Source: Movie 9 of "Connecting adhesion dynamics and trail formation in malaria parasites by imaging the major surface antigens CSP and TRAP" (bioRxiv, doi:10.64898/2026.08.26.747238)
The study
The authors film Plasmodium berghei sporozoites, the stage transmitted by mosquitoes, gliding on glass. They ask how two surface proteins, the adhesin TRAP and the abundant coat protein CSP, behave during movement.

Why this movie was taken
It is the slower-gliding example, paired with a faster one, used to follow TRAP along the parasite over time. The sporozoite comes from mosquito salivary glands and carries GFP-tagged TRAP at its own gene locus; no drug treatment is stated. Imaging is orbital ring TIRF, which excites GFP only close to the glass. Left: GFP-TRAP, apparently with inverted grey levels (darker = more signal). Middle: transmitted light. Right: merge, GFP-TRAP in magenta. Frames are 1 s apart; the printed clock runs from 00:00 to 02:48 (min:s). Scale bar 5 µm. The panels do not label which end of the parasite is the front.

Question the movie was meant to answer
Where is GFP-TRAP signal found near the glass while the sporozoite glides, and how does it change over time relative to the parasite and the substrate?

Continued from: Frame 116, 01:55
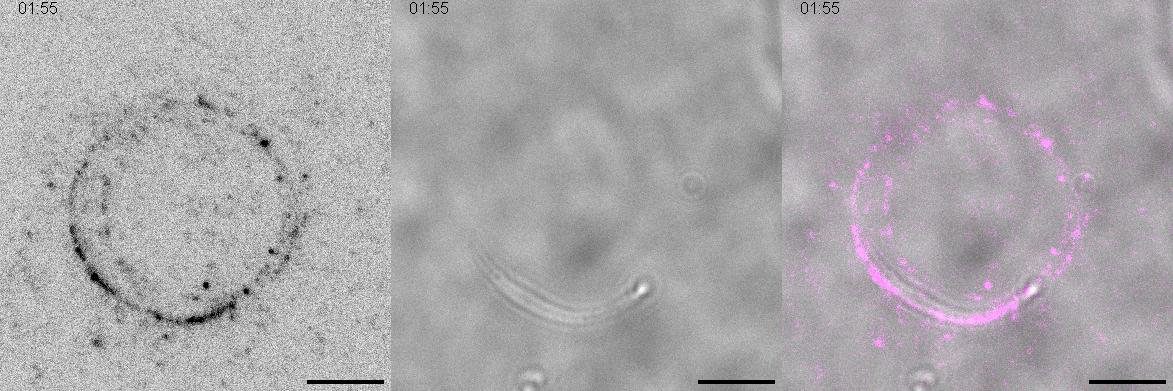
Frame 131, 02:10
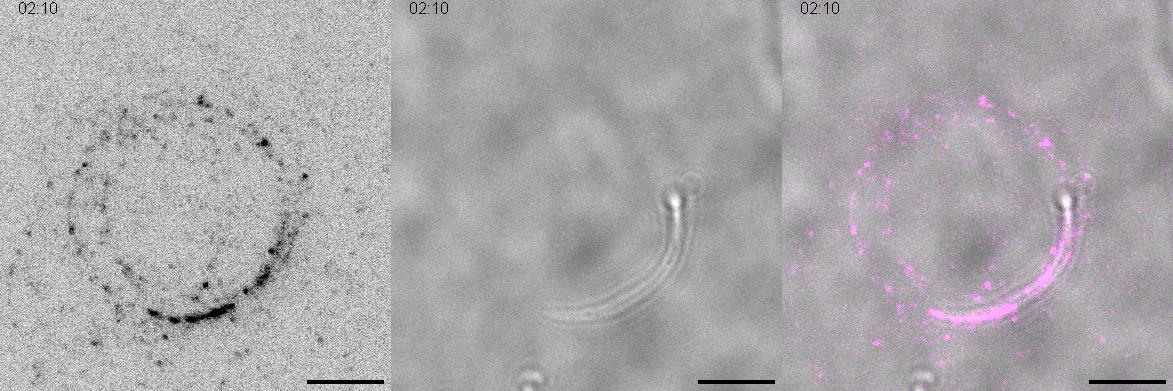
The sporozoite hands over from one TRAP contact to the next and slows as it does so. The tip covers about 6 µm in 15 s, at 0.5–0.6 µm/s until 02:00 and then mostly 0.3–0.4 µm/s. As the old rear contact thins, two weaker GFP-TRAP foci remain near the tail and advance with the cell, visible until about 02:02–02:03 and mostly gone by 02:05. Little is left on the glass, so some of that TRAP clearly moved on with the cell before it dispersed or rose out of TIRF range. Slowing during this release is further evidence that losing rear adhesion alone does not cause a burst.

The former front contact stays in place for the whole interval and is dense as the body slides over it. By 02:10 the tail tip has reached its back edge, making it the rear contact. Its grip could be restraining the cell, but that is a guess.

Ahead, a second contact builds from about 02:05 along older puncta and is denser by 02:10. A gap separates it from the first, so the cell probably engages TRAP in discrete patches, without a new surge.

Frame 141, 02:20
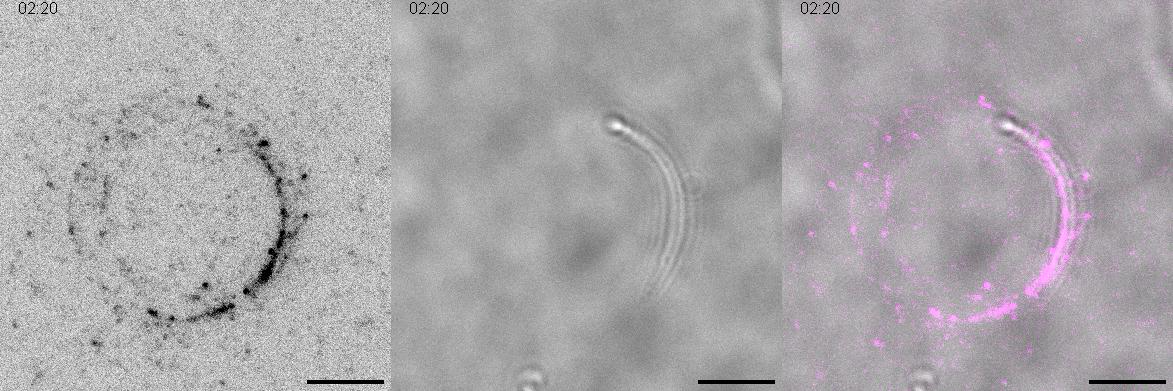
The sporozoite hands its grip from the rear TRAP contact to the second, front-built one, and speeds up as it does so. The tip covers about 7 µm in 10 s, at roughly 0.5–0.65 µm/s until 02:17 and then 0.9 µm/s. The rear contact stays fixed while it thins from the back, clearly by 02:14–02:17, so weakening precedes the fastest phase, as a rear brake would predict. The front contact strengthens over the same seconds, however, so added traction remains possible. By 02:20 the tail has cleared the old contact, leaving a beaded streak about 5 µm long: this release sheds appreciable TRAP.

The gap between the two contacts stays put on the glass, supporting engagement in discrete patches. GFP-TRAP extends forward to an older fixed punctum, 2–3 µm behind the tip. By 02:20 the densest TRAP lies at the rear of the second contact, just after the tail has reached it. Its back edge has moved forward about 1 µm from a punctum left behind. TRAP carried near the tail may be adding to the contact there; compaction or closer apposition would look similar.

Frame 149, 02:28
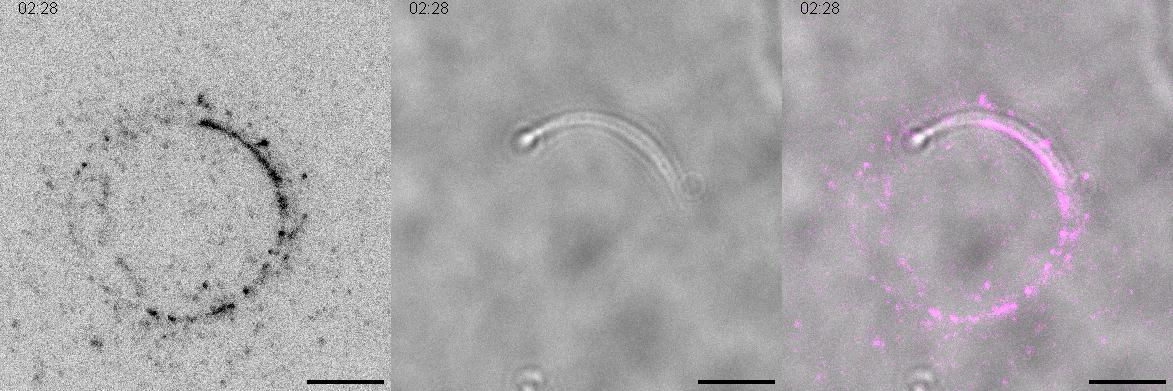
The sporozoite releases its rear TRAP contact and shifts its grip to a new front one, accelerating from about 0.6–0.7 µm/s until 02:24 to 0.8–1 µm/s by 02:25–02:28. The dense rear signal is drawn in by about 3 µm from 02:21 to 02:25, and the contact breaks up by 02:27, leaving weak beads. From about 02:25 two rear foci keep station about 11 and 12 µm behind the tip. A third, about 6 µm behind it, also moves with the cell from about 02:20 to 02:26. Some TRAP is therefore carried forward past the glass-fixed contacts, which explains part of the moving rear edge without requiring compaction by the tail.

At the front, a faint streak becomes a dense contact over about 3–4 µm between 02:24 and 02:25. Such rapid appearance along that length suggests TRAP already on the surface was brought close to the glass, although clustering could contribute. Its leading edge then stays fixed while the refractile tip moves on, from about 2 to about 4.5 µm ahead. The front is probably raised, so the cell advances quickly without visible TRAP contact near its tip. Brake release and new traction still coincide.

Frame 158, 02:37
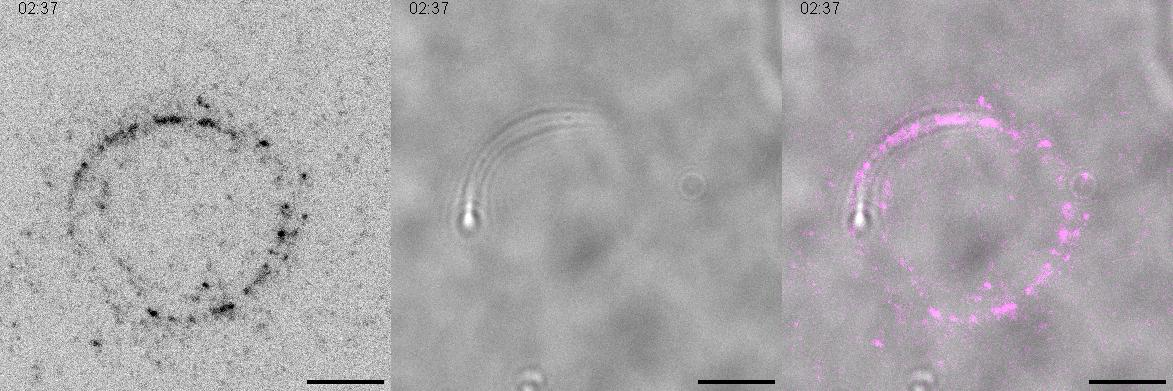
The sporozoite transfers its grip from the former front contact, now under its tail, to a new TRAP contact ahead, without a burst. Its tip covers about 7 µm in 9 s, at roughly 0.8–0.9 µm/s until 02:34, then 0.5–0.6 µm/s. The rear contact peels from the back, shrinking by 02:34 to a dense patch at its forward end. That patch weakens by 02:37 as the tail reaches it, leaving faint remnants and the older fixed punctum. Slowing during this loss again argues that rear release alone does not set speed.

The front gap seen at 02:28 closes. GFP-TRAP appears beyond the old contact by 02:30, and its back part condenses by 02:31 and then stays put on the glass. A weaker, beaded streak extends forward to within about 2 µm of the tip, partly over older deposits. The raised front has probably settled, bringing TRAP into TIRF range, though fresh secretion could contribute. A fixed gap separates the two contacts, again suggesting patchwise engagement.

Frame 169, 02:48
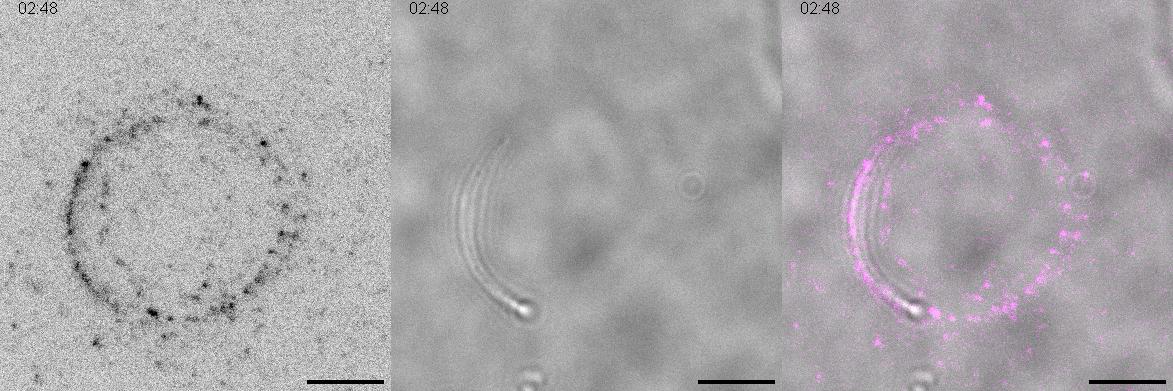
The sporozoite ends the movie in another handover of grip, slowing over a rear TRAP contact and speeding up as it loosens. Its tip covers about 7 µm in 11 s: near 0.9 µm/s until 02:39, about 0.3–0.6 µm/s until 02:42, then rising gradually to 0.8 µm/s.

The rear contact's back edge barely moves during the slow phase, while GFP-TRAP fills the gap just ahead of it. After 02:42 it thins, and by 02:48 only weak beads remain there. The new rear focus, roughly 6 µm ahead and 10–11 µm behind the tip, sits on a punctum already fixed at 02:37. TRAP carried at about that place in the cell may simply be passing over it, although compaction is possible.

A dense front contact is present by 02:41 and stays put, yet the cell is still slow, so new front TRAP alone does not set off acceleration. A rear brake fits better here, though earlier releases without bursts show it is no rule. Overall, TRAP contacts hold to the glass while the cell passes over them, a smaller set of TRAP foci rides with the cell, and some TRAP is shed; the fate of the rest is unresolved.

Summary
The sporozoite glides counter-clockwise for about two and a half laps at roughly 0.6 µm/s, by moving over GFP-TRAP contacts that mostly stay fixed on the glass. In the known model, actomyosin drives TRAP rearward, so a gripping contact pushes the cell forward; the motor is not visible here. New contacts typically appear 1–4 µm behind the refractile front tip, lengthen forward, pass under the body and become the rear contact, the same front-to-rear cycle seen by interference microscopy in other work (PMC12583564). One is followed almost from front to back between 00:15 and 00:25. Rear contacts then thin or bead and are lost as the tail passes, usually leaving faint puncta and sometimes a conspicuous deposit (shed by 00:31 and still in place near the end). A second set of GFP-TRAP foci travels with the cell, most clearly about 11 µm behind the tip. Speed varies from about 0.2 to 1.3 µm/s. Several accelerations coincide with rear release (00:48–00:51, 01:09–01:12, 01:43–01:48), but other releases bring no burst (01:18–01:38, 02:00–02:10). By 02:48 the cell has begun another handover between contacts.

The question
Largely answered for position, partly for mechanism. GFP-TRAP near the glass lies in one or a few patches or streaks under the body, often densest toward the rear, and in a trail behind it. Most patches stay put on the glass, so they shift rearward relative to the cell, and are replaced from the front and lost at the back (00:07–00:25, 01:55–02:10). Some foci instead keep their place in the cell, about 11 and 12 µm and at times 2 or 6 µm behind the tip (00:31–00:41, 01:11–01:28, 02:20–02:28). In the paired faster glider, a front and a rear spot likewise ride with the cell. The deposit shed at 00:27–00:31 shows that some TRAP is left on the glass. TIRF cannot show TRAP away from the glass or tell surface from nearby intracellular TRAP, so secretion versus closer apposition, and the fate of most released TRAP, remain open.

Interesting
1. Rear contacts may act as brakes. At 02:39–02:48 the cell stays slow despite a front contact and speeds up as the rear one thins. Confidence is low, because several releases bring no burst and, over the whole movie, the amount of rear GFP-TRAP does not predict speed. In other work, TRAP mutants that cannot be cleaved efficiently glide slowly and haltingly (PMC3406075), so release does matter. Test with traction-force imaging, or by filming release and speed together in such mutants.

2. Two TRAP populations coexist: discrete patches anchored to the glass, and foci that ride with the cell (00:31–00:41, 01:11–01:28). That both exist is fairly certain. The riding foci are probably internal stores or surface TRAP not bound to glass, which is a guess. Rear contacts look densest where the two overlap, which may explain apparent compaction by the tail. Test with a pH-sensitive or surface-only label on TRAP, photobleaching and single-molecule tracking.

3. Deposits outlast the parasite's passage, yet it builds contacts up to 2 µm outside its old arc (01:28; offset tracks at 01:55). Shed TRAP is therefore probably not needed as a guide, though it could still alter local grip. The offset is clear, the lack of influence uncertain. Test by comparing speed and adhesion on clean and previously gliding-coated glass.

